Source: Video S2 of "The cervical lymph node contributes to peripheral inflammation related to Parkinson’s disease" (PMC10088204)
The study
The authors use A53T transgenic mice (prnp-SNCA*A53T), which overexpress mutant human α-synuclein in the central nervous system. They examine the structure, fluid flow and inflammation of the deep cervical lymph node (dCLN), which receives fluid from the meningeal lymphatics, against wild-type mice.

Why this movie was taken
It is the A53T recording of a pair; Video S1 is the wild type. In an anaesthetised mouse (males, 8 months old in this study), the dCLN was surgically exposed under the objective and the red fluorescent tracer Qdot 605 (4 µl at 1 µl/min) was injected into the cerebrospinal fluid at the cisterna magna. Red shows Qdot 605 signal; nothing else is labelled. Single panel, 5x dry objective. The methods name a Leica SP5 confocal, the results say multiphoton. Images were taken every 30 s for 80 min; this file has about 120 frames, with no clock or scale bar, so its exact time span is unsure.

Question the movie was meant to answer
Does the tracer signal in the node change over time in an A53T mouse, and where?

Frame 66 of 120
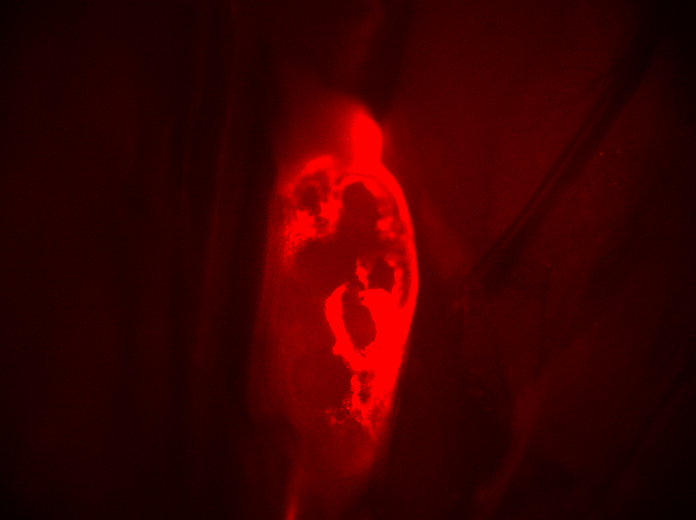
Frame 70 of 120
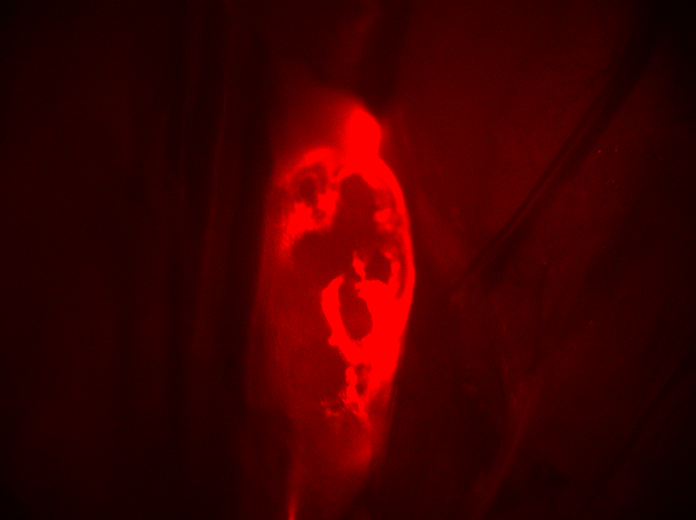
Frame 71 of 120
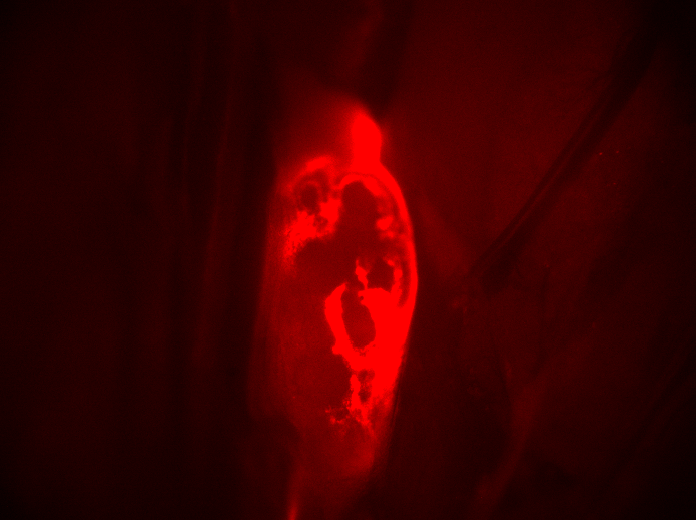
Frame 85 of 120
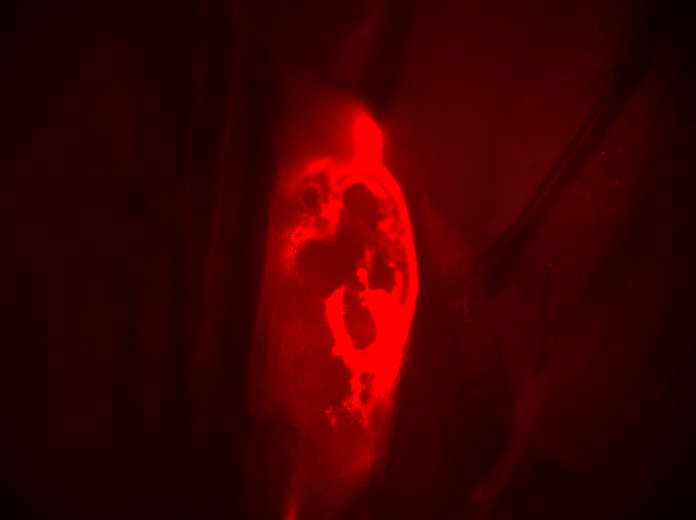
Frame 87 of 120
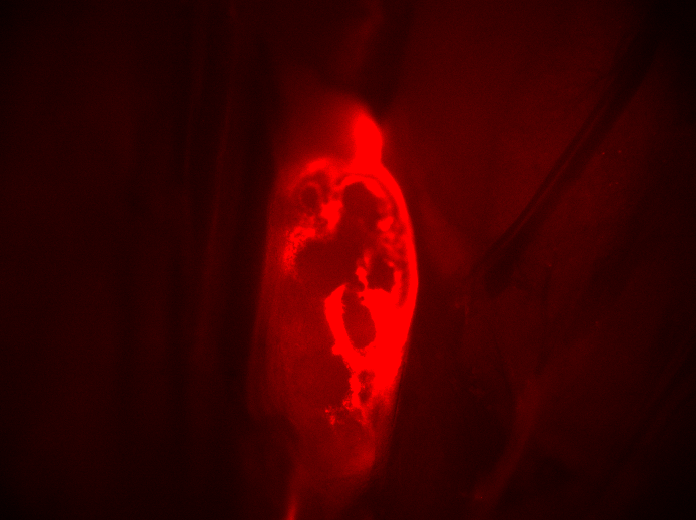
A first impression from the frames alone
A speckled tracer zone moves along the far flank, emptying behind as it advances. Seen: the far-shoulder patch brightens and extends after frame 55. Its entry-pole side then dims while the speckled leading part persists, and by frames 109 to 120 the original shoulder is largely dark and only spots farther along remain. Knowledge: sinuses are crossed by reticulum and lined by phagocytes, so particles can be delayed without being fixed. Inference: a finite bolus of Qdot may be moving through a sinus by repeated trapping and release, or riding on slowly moving cells, which differs from simple filling or permanent capture. The trend continues while the node lies still (frames 87 to 97 and 106 to 112), but a slow tilt of this pole is not excluded.

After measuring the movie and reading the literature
A tracer pulse washes through a lymph node
In one Parkinson's-model mouse, tracer drained from the brain fluid moved down one side of a neck lymph node as a pulse that emptied behind itself, and this part of the node dimmed and recovered twice while nearby neck tissue was shifted.

Lymph enters a node beneath its capsule and passes through sinuses crossed by fibres and lined by phagocytes (established knowledge). The first reader saw a speckled tracer zone advance along the far flank and empty behind itself. In this one A53T movie that is real. Along a node-registered path, the shoulder brightened to frame 71 and was nearly dark by 112-120, while points farther along peaked at about 93, 115 and 120. The centroid moved forward in 4 of 4 still blocks. In frames 106-112 the upstream box lost 39 grey levels and the downstream box gained 35, with node interior and muscle changing by less than one.

The best reading is washout: mostly free tracer carried by lymph through a fixed meshwork. The speckle pattern stays within a pixel of the tissue in 87-97, and the test detects 4 of 4 real jumps. Against this, the band loses 15% of its signal in 106-112 and the pattern match weakens there, so loss to depth or exit also occurs and cells are not cleanly tested at that stage. Trapping and release is compatible but untested, and so is the cause of the clear lymph, since the entry pole is still partly saturated.

The advance was interrupted twice. The flank dimmed and recovered in 72-85 and 99-107. Both dips, 2 of 2, accompany a sustained 9-18 pixel shift of neighbouring tissue. In the first, tracer moved along a medial path that persisted after posture returned, so that stream is real flow. In the second the medial boxes did not brighten; only the shoulder did. Dimming did not scale with shift, lagged it in the second event, and the final decline had no shift. The far edge of the node also deformed. I therefore withdraw "rerouted twice": rerouting is seen once, and mechanical control is a hypothesis.

The wild-type movie also empties upstream and retains tracer downstream, faster, so washout is not a mutant feature; one node per genotype supports no comparison. The paper reports slow passage and plots whole-node signal; Fig. 1I-J does not show local emptying. The nearest paper opened models streams through rat deep cervical nodes by MRI. What remains new is small: a visible pulse with a rear edge and one transient stream, in one animal. Unsaturated z-stacks with gentle imposed displacement would test the rest.

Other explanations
1. Tilt or focus only. For: far edge deforms up to 8 px in 2 of 2 dips, and the second dip has no new stream. Against for the overall advance: 106-112 is still to about 1 px. About 8% for the advance; about 50% as a main cause of the second dip.
2. Loss into deeper sinus or out of the node under the same place. For: 15% signal loss in 106-112. Against as sole cause: simultaneous downstream gain. About 12% as main cause; a contribution is likely.
3. Trapping and release by sinus phagocytes. Compatible with the slow rear edge and remaining spots; no test in this movie separates it from slow flow. About 30% as a substantial contribution.
4. Crawling cells carrying tracer. Against: no speckle shift in 87-97; loss and return within frames. Not tested cleanly in 106-112, where the pattern changes. About 4%.
5. Bleaching. Against: downstream rises, muscle stays 62-64 in still frames. About 1%.
(Probabilities overlap where contributions can coexist.)

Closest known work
Nearest opened paper: PMC13596731 (passages), contrast MRI after CSF infusion in rat deep cervical nodes, modelling tortuous tracer streams through the sinuses. Same: CSF tracer moves as streams inside this node. Differs: rat, 5-minute frames, modelled paths. What is left as new: one optically seen pulse with a rear edge, and one transient medial stream.
PMC10088204 (source, opened): same movie; slow passage and retention, no local emptying.
PMC9251010 (opened, passages): tracers collect in a dense meshwork at the subcapsular-medullary border; nodes excised at 1 h.
PMC3879644 (opened, passages): CSF-injected Qdot in the subcapsular sinus of submandibular nodes at 6 h, and in deep cervical nodes of 2 of 7 mice; no intranodal dynamics.
PMC10808075 (opened, passages): lymphatics feeding the deep cervical nodes; no intranodal dynamics in the passages.
PMC9626437 and PMC11554713 (not opened; openings seen): lymph-node flow models.

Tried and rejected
First report said tracer was rerouted twice; the added test found the medial stream in 1 of 2 dips, so this is withdrawn. First kymograph path missed the patch, redrawn. First medial box missed the stream, replaced. Phase correlation of muscle disagreed with patch matching; patch matching used, though its match quality drops to 0.58-0.79 during shifts. Cells as carriers disfavoured. Bleaching rejected. Signal conservation tested and not met in 106-112. WT centroid unusable late because the node moves. First registration script failed on an argument.

